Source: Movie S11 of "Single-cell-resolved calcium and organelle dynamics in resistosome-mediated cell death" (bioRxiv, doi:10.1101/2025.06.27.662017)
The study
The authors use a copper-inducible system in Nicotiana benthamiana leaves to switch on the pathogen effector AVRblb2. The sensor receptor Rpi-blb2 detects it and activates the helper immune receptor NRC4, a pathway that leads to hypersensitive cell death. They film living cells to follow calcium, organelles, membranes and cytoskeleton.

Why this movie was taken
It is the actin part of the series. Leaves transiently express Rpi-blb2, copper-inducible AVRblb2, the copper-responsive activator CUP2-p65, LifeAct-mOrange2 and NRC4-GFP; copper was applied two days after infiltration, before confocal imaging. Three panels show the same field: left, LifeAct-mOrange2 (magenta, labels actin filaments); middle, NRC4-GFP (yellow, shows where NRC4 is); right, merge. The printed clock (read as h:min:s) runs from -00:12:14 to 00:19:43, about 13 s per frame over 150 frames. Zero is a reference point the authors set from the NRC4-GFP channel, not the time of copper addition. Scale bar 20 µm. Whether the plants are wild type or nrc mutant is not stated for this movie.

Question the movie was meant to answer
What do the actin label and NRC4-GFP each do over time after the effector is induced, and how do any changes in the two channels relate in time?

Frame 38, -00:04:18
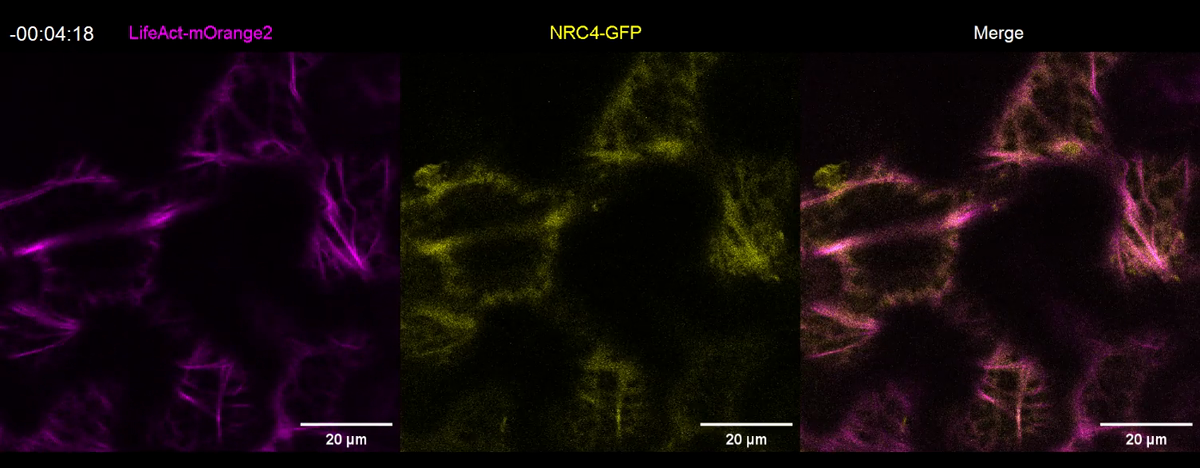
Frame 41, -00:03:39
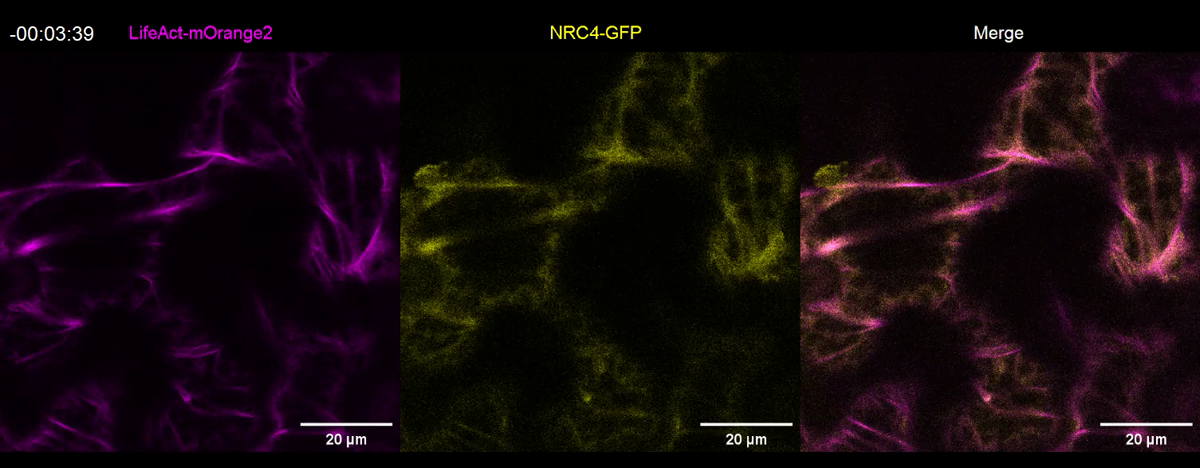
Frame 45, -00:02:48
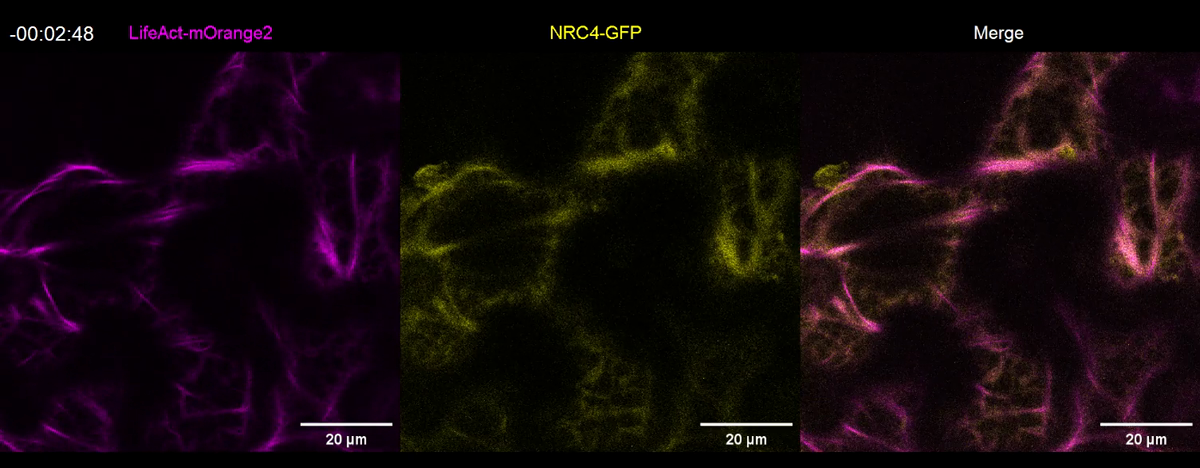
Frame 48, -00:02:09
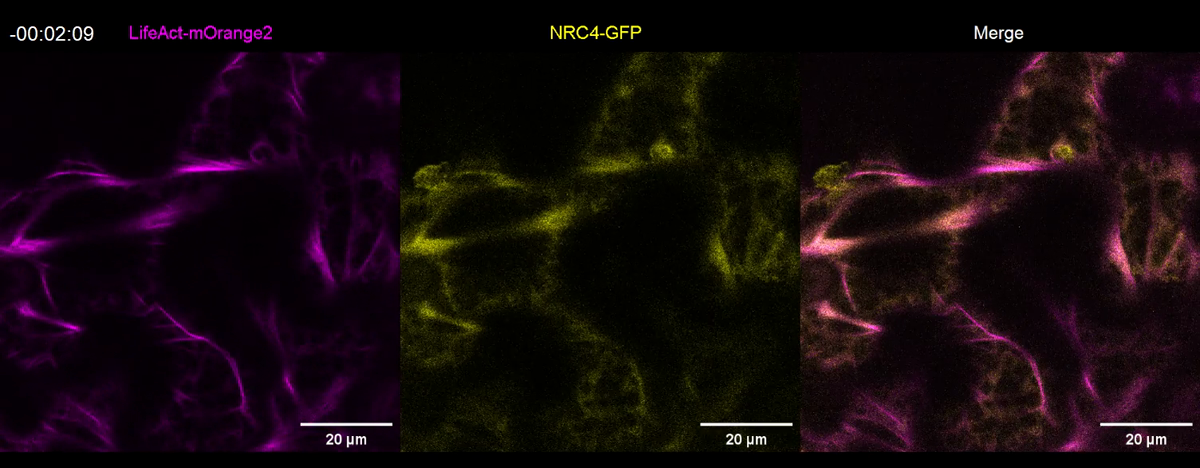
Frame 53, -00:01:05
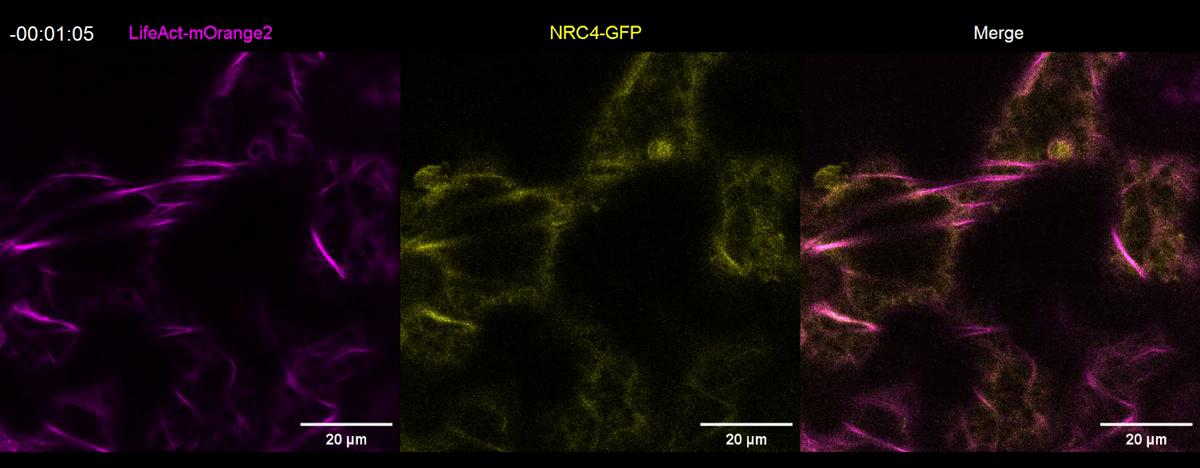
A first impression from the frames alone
Cytoplasm stops moving while actin cables are still whole. Seen: cables that had rearranged every 13 s become nearly identical between successive frames from about -01:31 (compare -01:18, -01:05 and -00:26), before they break up between about -00:39 and 00:25. The NRC4-poor neighbour keeps moving at first. Established: plant cytoplasmic streaming needs myosin and intact actin, and raised cytosolic calcium can stop it. Inference: motor function fails before the tracks do, perhaps through calcium entering via resistosomes too few or small to see. Filament arrest and later severing could then be two separate steps.

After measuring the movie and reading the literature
Cell contents freeze before their actin cables break
In one leaf cell starting immune cell death, the actin cables stop moving about one and a half minutes before they fall apart, as the authors already report, while a bordering area without visible immune clusters pauses for a few minutes and then moves again.

Before activation, actin cables in these leaf cells rearrange strongly between frames. The first reader said that this stops while the cables are still whole. In the one dying cell of the one actin movie, that holds: movement falls below half its usual level at -103 s in the upper and right lobes and later in the strands and lower lobes, and arrest precedes half-loss of filament alignment in 6 of 6 boxes, by about 90-127 s in the five with clear timing. Alignment is higher, not lower, just after arrest in all six. Two things narrow this. Bright-ridge strength had already slipped by 20% before or at arrest in two boxes, and under the strictest arrest rule two boxes become fully still only after alignment starts to fall. So visible cables outlast movement; whether finer actin does is unknown.

Arrest before puncta repeats for mitochondria in S9 and ER in S14, but not in S12's NRC4 signal, which is too noisy, and only as a trend in S5 and S6.

The observation is not new. The paper states the order, shows a kymograph of this movie with the arrest starred, and plots alignment. Its text gives 3-4 min; its kymograph and my measurement give about 1.7 min. By eye an NRC4 line is present by -77 to -51 s, so arrest leads visible NRC4 structure by less than the clock implies.

The cause is untested. Nothing in S11 reports calcium or myosin. The order speaks against disassembly as the cause, which the paper suggests. Calcium is plausible: signal rises as motion falls in part of S6, the paper reports that cytosol stays dynamic with NRC4-3A puncta, and calcium is reported to inhibit plant myosin. S5 was already slow before its peak, and energy loss or a gelled cytoplasm would look alike.

The part I did not find in print is the neighbour. It has no clear repeat in five other movies. In this field, two NRC4-poor boxes, possibly one cell, stop at -52 and -13 s and resume at +180 and +308 s without NRC4 puncta. The pause is deeper than any other ten-pair spell in the movie (0.18 against a minimum of 0.42). A reversible bystander arrest is possible, about 40%; chance or weak activation of the neighbour remain open.

Verdict: real and already reported; the causal argument and the recovering neighbour are what is left.

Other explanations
1. Cytoskeleton disassembly causes the arrest (the paper's suggestion). Against: anisotropy is raised, not lowered, just after arrest in 6 of 6 boxes. For: ridge strength fell early in 2 of 6, and fine filaments or turnover are below resolution. About 20%.
2. Energy failure: mitochondria stop and round up 2-3 min before puncta (paper text); ATP loss could lock motors. Not tested. About 15%.
3. Gelled cytoplasm or crosslinked actin: the NRC4 network blurs as motion stops (by eye). Not tested. About 15%.
4. Drift, repeated frames, dimming. Rejected in the released movie, except that raw drift was corrected by the authors. Under 2%.
5. Neighbour pause as a chance quiet spell: not matched elsewhere in this movie, but that is about 9 independent windows from one field. Focus: neighbour sharpness dips only modestly in the right box (0.207 to 0.141) and rises in the bottom-left, so a shared focus loss is unlikely. Another possibility is a neighbour with its own weak, sub-threshold activation. Together about 60%.

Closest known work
Nearest: the source preprint (opened): same movie, same order of arrest then loss of alignment. Left as new: lag measured box by box, the argument that this order speaks against disassembly as the cause, and the neighbour pause. PMC6471457 (opened, keyword passages): review; Ca2+ inhibits the 170 kDa plant myosin (cites Yokota 1999) and activates severing by villins and gelsolin-like proteins; supplies the mechanism, not in NLR cell death and not this order. Abstract openings only, not opened: PMC12310787 (metacaspase 5, microtubules, hypersensitive response), PMC13596920 (lidocaine reversibly slows Egeria streaming and disrupts F-actin), PMC13680970 (organelle movement in N. benthamiana). Nothing on a neighbour pausing beside a dying plant cell turned up, in openly licensed titles and abstracts only.

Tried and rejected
S12 NRC4 motion as an arrest test: no fall before puncta in the dying cell (0.43-0.54 up to zero), noise-dominated. S12 neighbour: slowest around zero (0.17-0.18) but dipped to about 0.2 earlier. S5 and S6 calcium against motion: mixed, boxes mix cells, colour maps read as summed brightness; S6 bottom box slows (0.14 to 0.08) and recovers, S6 right neighbour and S5 neighbours show no clear pause. S14 bottom strip: 0.14 to 0.016, back only to 0.05-0.07, cell identity unsure; S14 left area does not stop at zero (0.31-0.37); S14 right-edge box shows no pause. Drift and duplicates: none found. Ridge strength as a second integrity measure gave a mixed answer on onset.

